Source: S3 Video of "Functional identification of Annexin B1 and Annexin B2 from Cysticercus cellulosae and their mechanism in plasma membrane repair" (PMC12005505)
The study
Annexins are proteins that bind phospholipid membranes when calcium is present. The authors express the parasite proteins in cultured C2C12 mouse muscle cells, injure the plasma membrane with a laser, and film a dye to follow the state of the membrane.

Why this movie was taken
It shows an ordinary, untransfected C2C12 cell, with no parasite annexin, injured in medium without calcium. It is one of the control conditions. The medium contains FM1-43 (shown in green), a dye that fluoresces when it is in membranes and does not readily cross an intact plasma membrane. A 405 nm laser was aimed at a circle 1-2 µm wide; the methods give a damage time of 40 s. The arrow marks the injury site. This is the fluorescence view only, a single panel, taken with a 60x objective on a confocal microscope. Images are 10 s apart; the printed clock (min:s) runs from -00:30 to 05:50, with injury at 0. Scale bar 5 µm.

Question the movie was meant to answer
Without calcium in the medium, how does the dye signal in an ordinary cell change over time and space after a laser injury?

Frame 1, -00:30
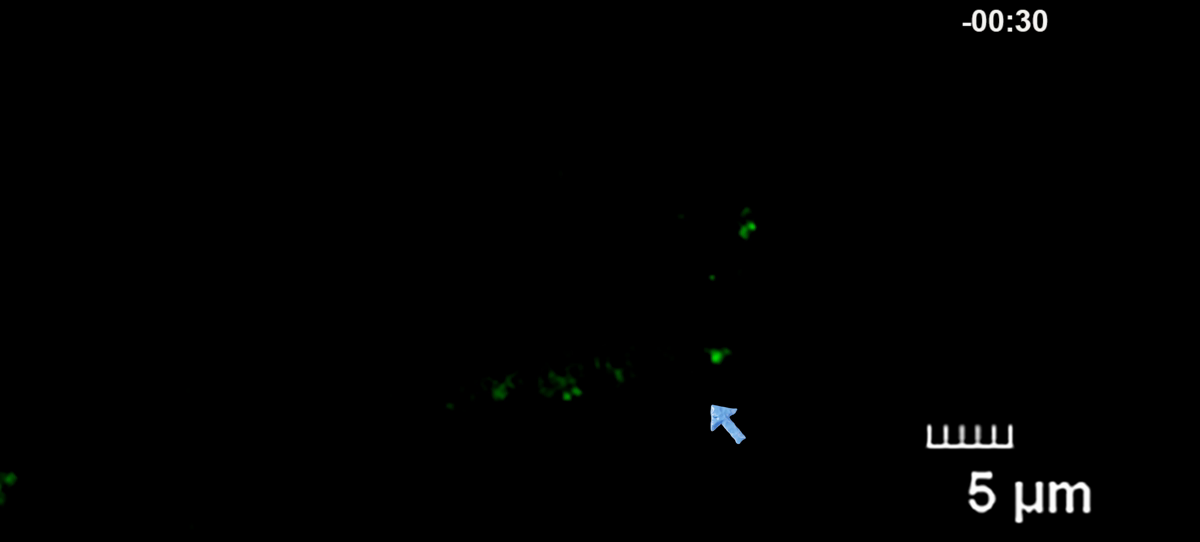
An intact C2C12 myoblast is resting 30 s before injury, with its plasma membrane still keeping FM1-43 out of most of the cell. The dye slips into the outer leaflet of the membrane and is almost dark in water, so it lights up strongly inside only if it reaches the abundant internal membranes, such as the ER, mitochondria and vesicles. Here the cell interior is dark apart from scattered puncta and a loose row of small clusters. These are probably endosomes that took up dyed surface membrane, though dye held in surface folds or debris would look similar. The cell's outline is not visible at this display setting, so the frame cannot place each spot relative to the cell edge.

In other mammalian cells, calcium rushing through a tear recruits annexins and dysferlin, drives vesicle exocytosis and helps ESCRT machinery close or shed damaged membrane. This cell has its own mouse annexins, but the medium lacks the calcium that would normally enter and activate them. The test is whether dye entry after the laser stays local and levels off, as expected of resealing, or keeps rising and spreading. One bright punctum already lies close to the arrow, so it belongs to the baseline, not the wound response.

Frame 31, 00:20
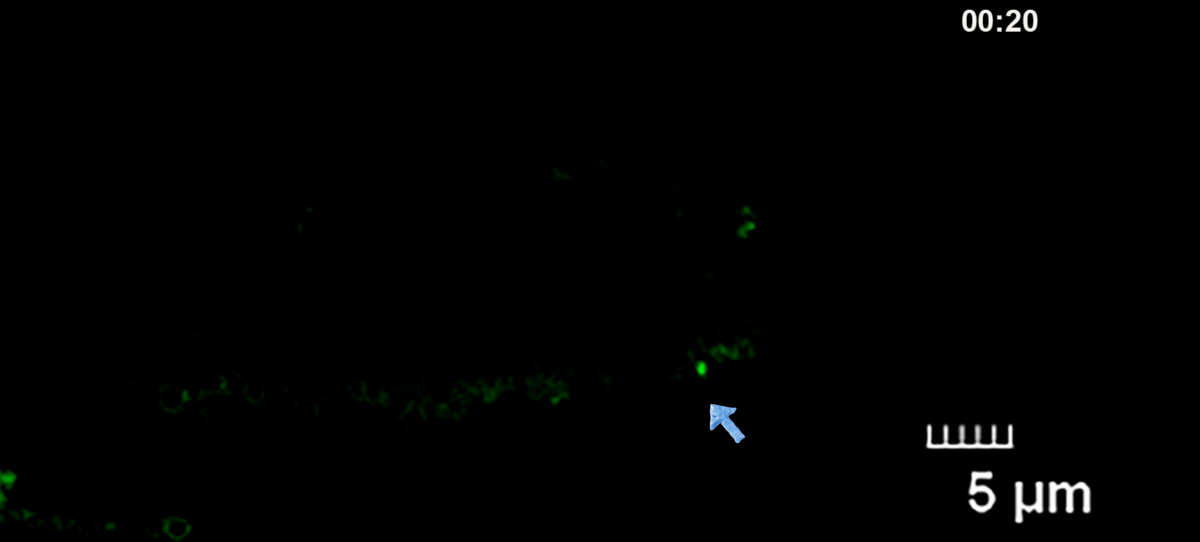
The injured cell has begun to admit FM1-43 at the wound, and the dye is probably binding internal membranes exposed through the tear. The puncta held steady until the laser. At 0 the signal beside the arrow vanished, the distant cluster almost vanished, and membranes of a neighbouring cell appeared. The matching bright-field view changes across the whole field at that instant, so the optical section shifted; bleaching by the 405 nm light may have added to the loss. By 10 s a spot appeared beside the arrow, and by 20 s it was brighter, with a mottled patch about 3-4 µm long beside it. It lies roughly 1 µm from the old punctum, so it is probably newly labelled membrane, not the baseline spot.

The section then held steady, and the distant cluster regained more than half its signal in place. That fits bleached, medium-accessible membrane picking up fresh dye and weakens the endosome reading for it. The longer row and the neighbour's ring-shaped vesicle first came into view with the shift at 0, not through dye spreading from the tear. Signal at the wound is still rising, with no sign yet of resealing, but 20 s is too early to call repair failed.

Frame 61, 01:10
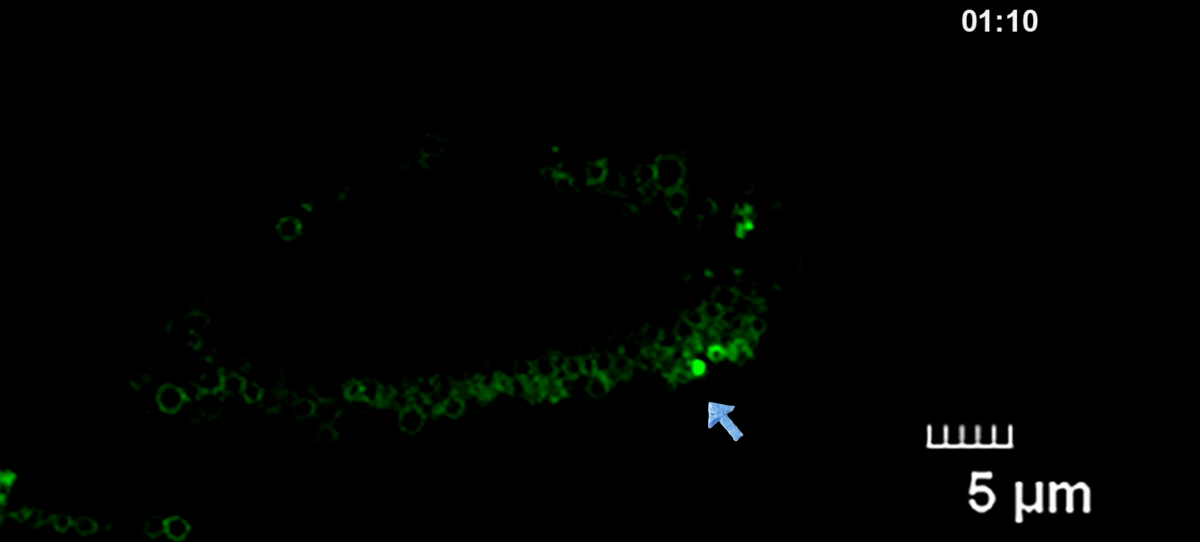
The wounded cell is still letting in FM1-43 at 01:10, with no plateau, so the membrane has not visibly resealed. The signal is strongest at the wound, where the patch has grown from a thin strip to a mesh reaching about 5 µm into the cell, and the gap between it and the longer row has filled. Rings with dark centres sharpen and brighten mostly in place. The matching bright-field view shows round bodies of this size packing the cell before injury, so dye is probably coating organelles that were already there rather than new vesicles travelling in. The large dark area they partly enclose is only partly nucleus: in bright field the nucleus fills its middle, with granular cytoplasm on both sides that has taken up almost no dye.

The row first came into view with the shift at 0, but the section has since been steady, so its continued rise is real dye uptake. Yet the separate chain, which lies on a neighbouring cell, has more than doubled since 00:20, so some labelling does not come through this wound. Without entering calcium, the cell's own annexins are probably poorly activated, though this movie cannot show that.

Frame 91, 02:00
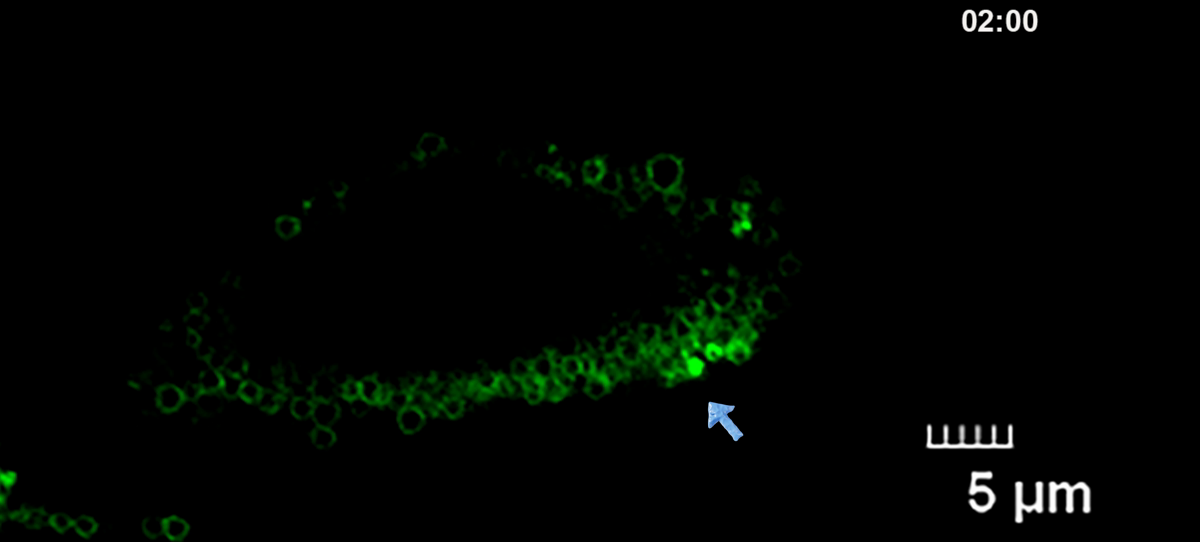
The wounded cell is still taking up FM1-43 at 02:00, so the tear has probably not resealed. If the 40 s laser exposure began at 0, the rise has outlasted it by over a minute, which points to a lasting leak rather than continuing damage. Dye already inside could still be settling onto membranes, but signal is building both beside the wound and farther away, up by about 80% since 01:10 with no plateau. The mesh by the wound stays brightest and thickens, and faint rings emerge around the far rim and at the far end of the cell.

These rings gain signal with little movement or change in diameter, supporting dye reaching existing membranes rather than vesicles gathering to patch the tear. The neighbouring cell's chain also brightens, by about 40%, although no laser was aimed at it. Part of the rise may therefore be slow labelling that needs no laser wound, but the wounded cell gains faster. The nucleus stays dark, and so does the granular cytoplasm around it, so being far from the labelled cell margin matters as well as being poor in membrane.

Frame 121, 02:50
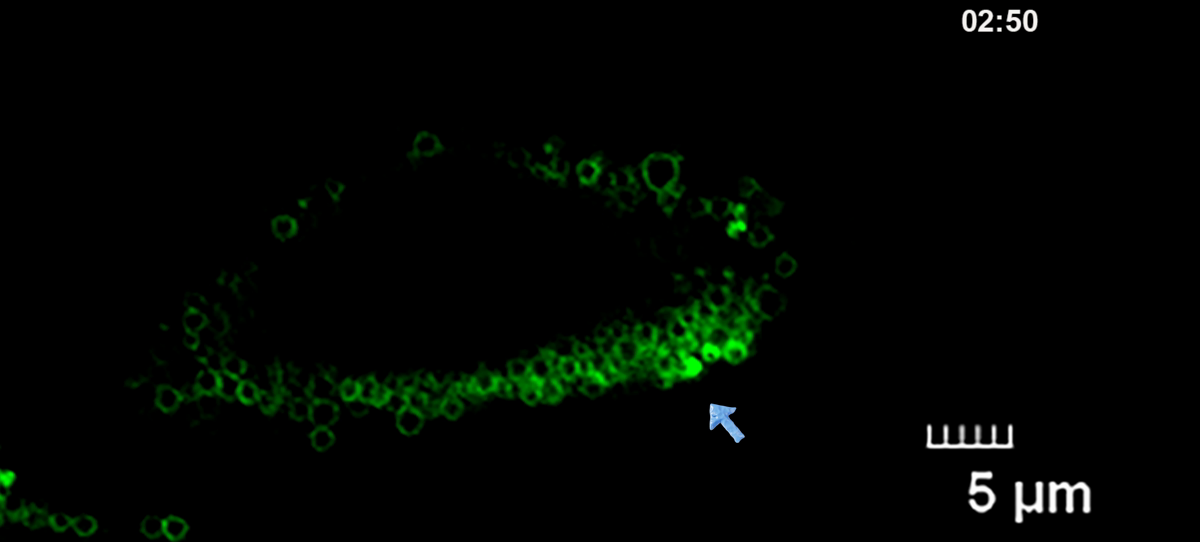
The wounded cell keeps loading FM1-43 at 02:50, so its membrane still shows no sign of resealing. The increase is gradual, about a third since 02:00: the mesh fills in beside the wound and along the band leading away, while rings on the far rim and at the far end of the cell become clearer. The neighbour's chain gains about a quarter over the same time, so some dye uptake is general and the rise at distant membranes cannot all be credited to this tear.

A small free dye could diffuse the length of this roughly 40 µm labelled region in seconds, so minutes of spreading, strongest near the wound, suggest that membranes there capture dye first and delay its advance. That gradient still favours the wound as the main leak.

The rings, mostly about 1-2 µm wide, again brighten almost in place, with no visible gathering into a patch. Similar round bodies filled the cell before injury, so swelling after the tear is not needed to explain them. They could be vacuoles, mitochondria that were already rounded, or even lipid droplets, because the dye does not identify the organelle. The nucleus stays dark, as does most of the granular cytoplasm beside it.

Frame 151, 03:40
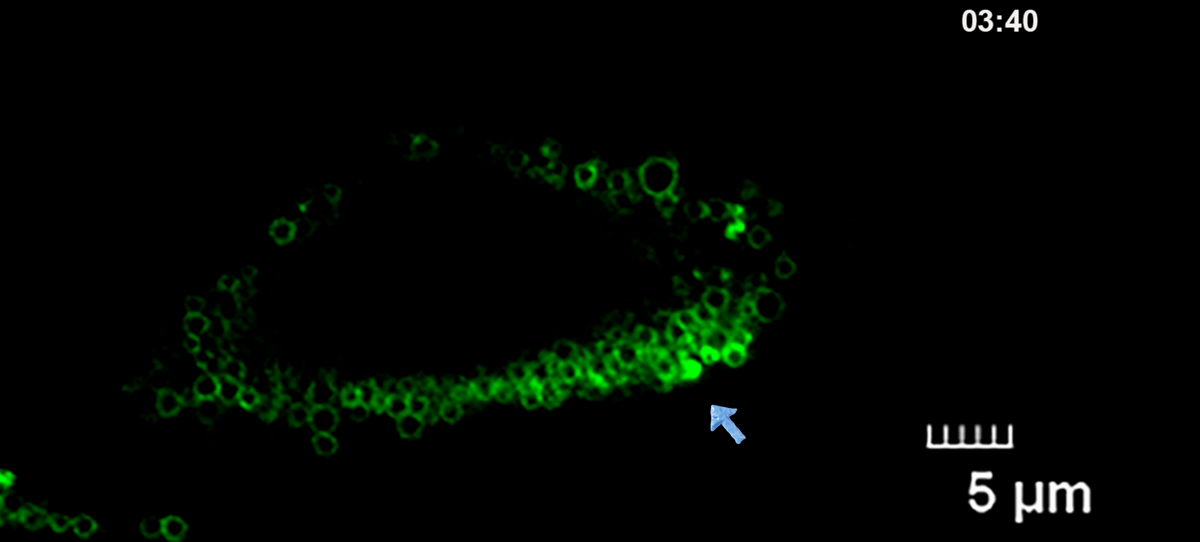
The wounded cell is still passing FM1-43 to membranes throughout its margin, at about half the rate seen between 01:10 and 02:00. The largest proportional gain is at the end of the cell farthest from the wound, where faint rings sharpen into a small cluster, up by more than a quarter. The mesh at the wound and the band beside it gain more in absolute terms, brightening by about a fifth while hardly extending.

That slowing is not by itself evidence of repair. Membranes near the wound may be approaching equilibrium with the dye, and the brightest spot there has already reached the display's limit. Dye already inside could also be redistributing to the far end, so continued entry is likely but less certain than my last note implied. The neighbour's chain gains only about a tenth over the same time, so its uptake is slowing too.

Most rings keep their size and neighbours, shifting only by fractions of a micrometre, so no membrane visibly gathers into a patch. One ring on the far rim loses definition, probably by leaving the focal plane. The nucleus stays unlabelled.

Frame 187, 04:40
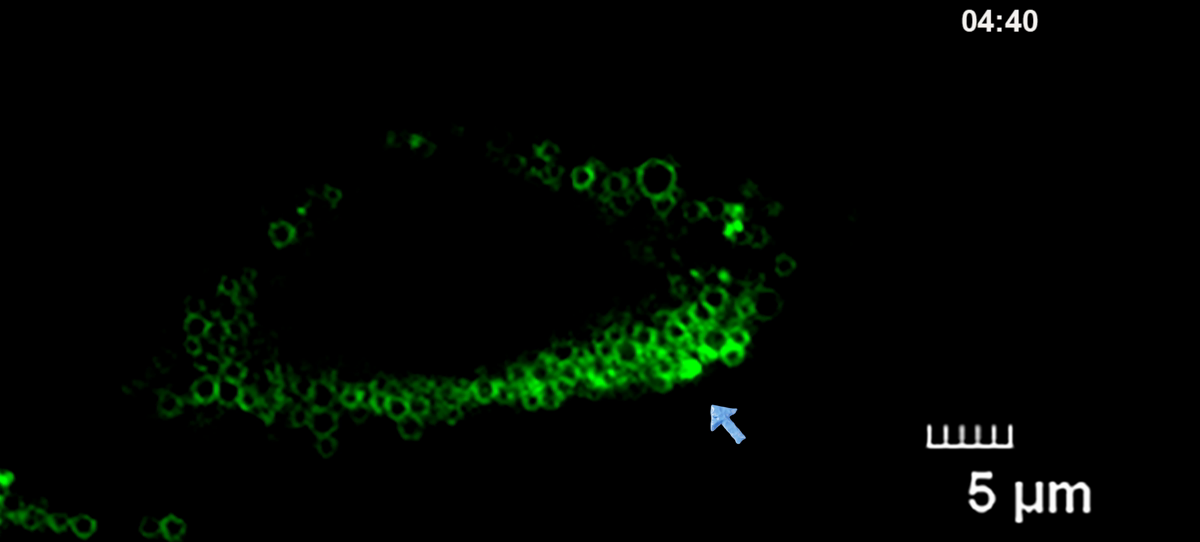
The wounded cell is still slowly loading FM1-43, at about a third of its rate between 01:10 and 02:00, with the largest gain in membranes beside the tear. The mesh there brightens and thickens toward the cell interior by about a fifth, and several rings stand out more sharply around their dark centres. The far-end cluster gains about a sixth, while the far-rim rings change less. That weakens my suggestion that membranes near the wound were nearing equilibrium. Fresh dye entering a persistent leak fits this better than redistribution alone, although a slight focus change could also sharpen the rings. The neighbour's chain rises by only about 5%, so its labelling is levelling while the wounded cell's is not.

The wound-side rings jostle slightly without visibly merging into a plug, and a larger pale ring at the adjacent tip fades, probably leaving focus. More than four minutes after injury, there is still no clear plateau at the wound, so resealing without external calcium has probably failed or remained incomplete. The cell nevertheless keeps its overall shape, with no visible collapse, and the nucleus remains dark.

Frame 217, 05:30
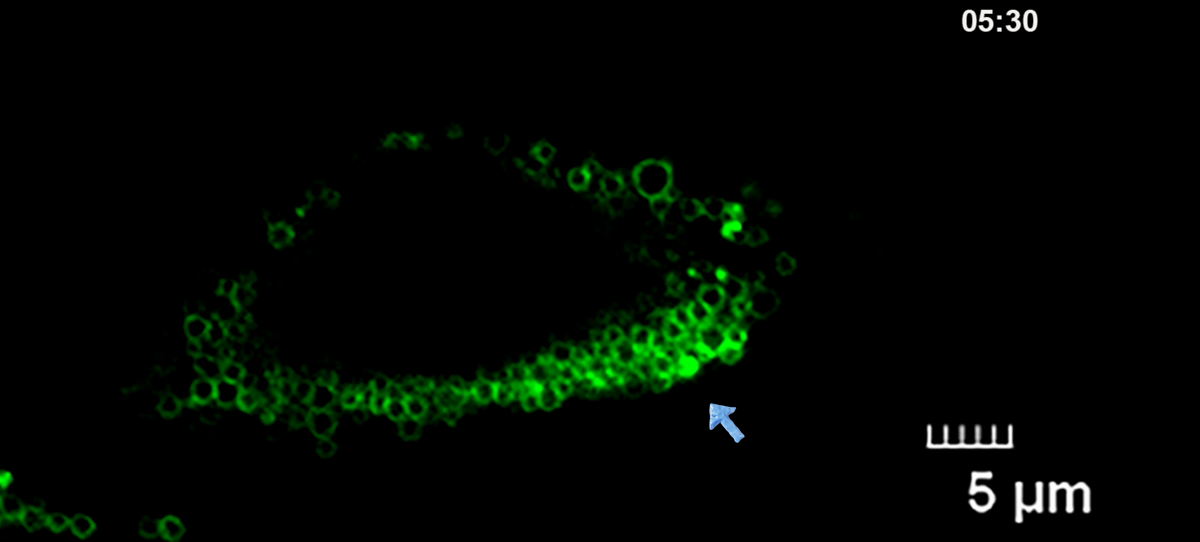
The wounded cell is still gaining FM1-43 at 05:30, but slowly: about 6% over the last 50 s, roughly a quarter of its rate between 01:10 and 02:00. The gain is clearest along the interior edge of the mesh beside the tear, at about a tenth, with a similar small rise at the far end. The neighbour's chain is nearly level, so the continuing rise is not a general change in brightness.

The slowdown still does not demonstrate resealing. Accessible membranes may be approaching equilibrium with the dye, and bleaching could offset slow entry. Display saturation hides gains only in the few brightest spots. Late or partial closure is also possible, but the dye already bound inside would stay bright either way. What the cell did not do is stop dye entry early and keep it local: labelling rose for minutes and reached its far end.

The rings beside the wound keep their size and neighbours, with no visible fusion or patch. On the far rim, one ring dims while faint others appear, probably through small focus shifts. The nucleus stays dark, and the cell keeps its shape.

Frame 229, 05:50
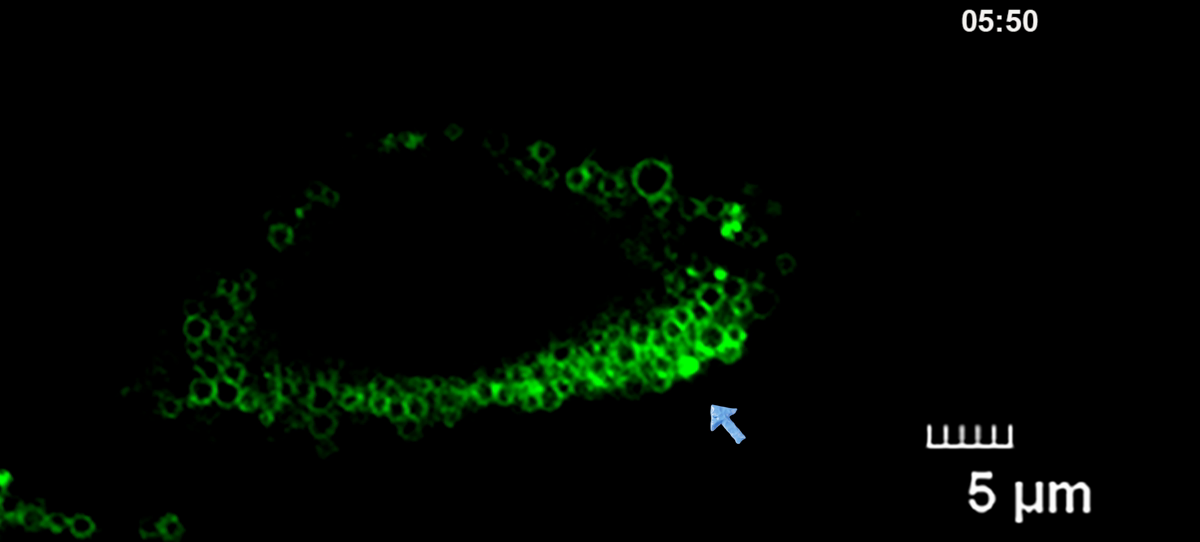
The wounded cell ends the recording heavily loaded with FM1-43 and still gaining slowly, about 3% in the last 20 s, with the mesh beside the tear becoming denser along its interior edge. Some peripheral rings and the neighbour's chain blur or fade slightly, so focus drift could account for part of a change this small. But the steady rise over the last minute, alike in the wounded and far halves of the cell, shows that labelling has slowed without reaching a plateau. The wound-side rings stay separate and in place, and the nucleus remains unlabelled.

Over the whole movie, dye entered beside the laser site within 10-20 s, kept accumulating to the end and labelled membranes to the cell's far end, while staying strongest near the wound. That long, spreading rise fits failed or very delayed resealing without external calcium, probably because the cell's own calcium-dependent repair proteins were poorly activated. The slowing cannot separate partial closure from membranes nearing equilibrium with the dye, and the neighbour's uptake shows that some labelling needs no laser wound. Showing that missing calcium is the cause needs the matching injury with calcium, measured across several cells.

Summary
FM1-43 reports a tear because it fluoresces once it reaches membranes inside the cell. At -00:30 the intact C2C12 myoblast shows only scattered puncta. At 0 the optical section shifted and signal beside the arrow vanished, perhaps partly bleached; a spot and a mottled patch appeared there by 10-20 s. By 01:10 the wounded cell had a labelled mesh at the wound and a band of rings along that side. By 02:50 both were brighter, and rings marked the far rim and far end. The rise then slowed, to about half its 01:10-02:00 rate by 03:40 and about a quarter by 05:30, but had not stopped at 05:50.

The signal stayed strongest near the tear, probably because membranes there captured dye first. Rings brightened almost in place, with no visible plug. The nucleus stayed dark, and so did most of the granular cytoplasm beside it. In other mammalian cells, entering calcium activates annexins and other repair proteins (PMC9970828). Without it, this cell probably resealed very late or not at all, although it kept its shape.

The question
Without external calcium, dye signal began at the wound within 10-20 s, spread to the far end of the roughly 40 µm labelled region and rose, ever more slowly, to the end, remaining brightest beside the tear. The movie answers the descriptive question clearly for this one cell: -00:30, 00:20, 01:10 and 02:50 show onset and spread, and 03:40-05:50 the slowing. It answers only partly whether repair failed. In other myoblast assays a plateau marks repair and an unabated rise marks failure (PMC7432481); here the rise slows without a plateau, which could be partial closure or membranes nearing equilibrium with dye. The neighbour's uptake means not all labelling need come through the wound, and the section shift at 0 explains the earliest distant signal. In the paper's companion film with calcium, one ordinary cell's dye also kept rising to 05:50, but over roughly 23 µm² rather than about 130 µm², so spread separates the two single cells better than a continuing rise does. Cell shape and section differ between them, so missing calcium is not shown to be the cause without several cells per condition.

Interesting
1. The labelled organelles are mostly separate, dark-centred rings 1-2 µm wide, with one of about 2.5 µm on the far rim that kept its size. The matching bright-field view shows such round bodies filling the cell before injury, so the wound did not create them. They could be vacuoles, already rounded mitochondria or lipid droplets. Their presence is certain, their identity is not. Markers for each organelle, imaged before and after injury, would show what they are and whether they swell.

2. The separate chain lies on a neighbouring cell. It appeared abruptly at 0, with the section shift, then brightened about sixfold, most of it by 03:40, although the laser was not aimed at it. Dye uptake into surface-connected or leaky organelles could explain it. I am sure of the rise, not the cause. An uninjured cell filmed in the same medium, with z-stacks, would measure this background uptake.

3. The wound-to-far-end gradient persists at 05:50, and granular cytoplasm on both sides of the nucleus stays nearly dark, though free dye should cross the cell in seconds. Membrane capture at the margin probably slows it, but uneven organelle density or type could contribute. I am moderately confident. Permeabilizing the whole cell afterward would reveal the available membrane, and bleaching a region would test dye exchange.

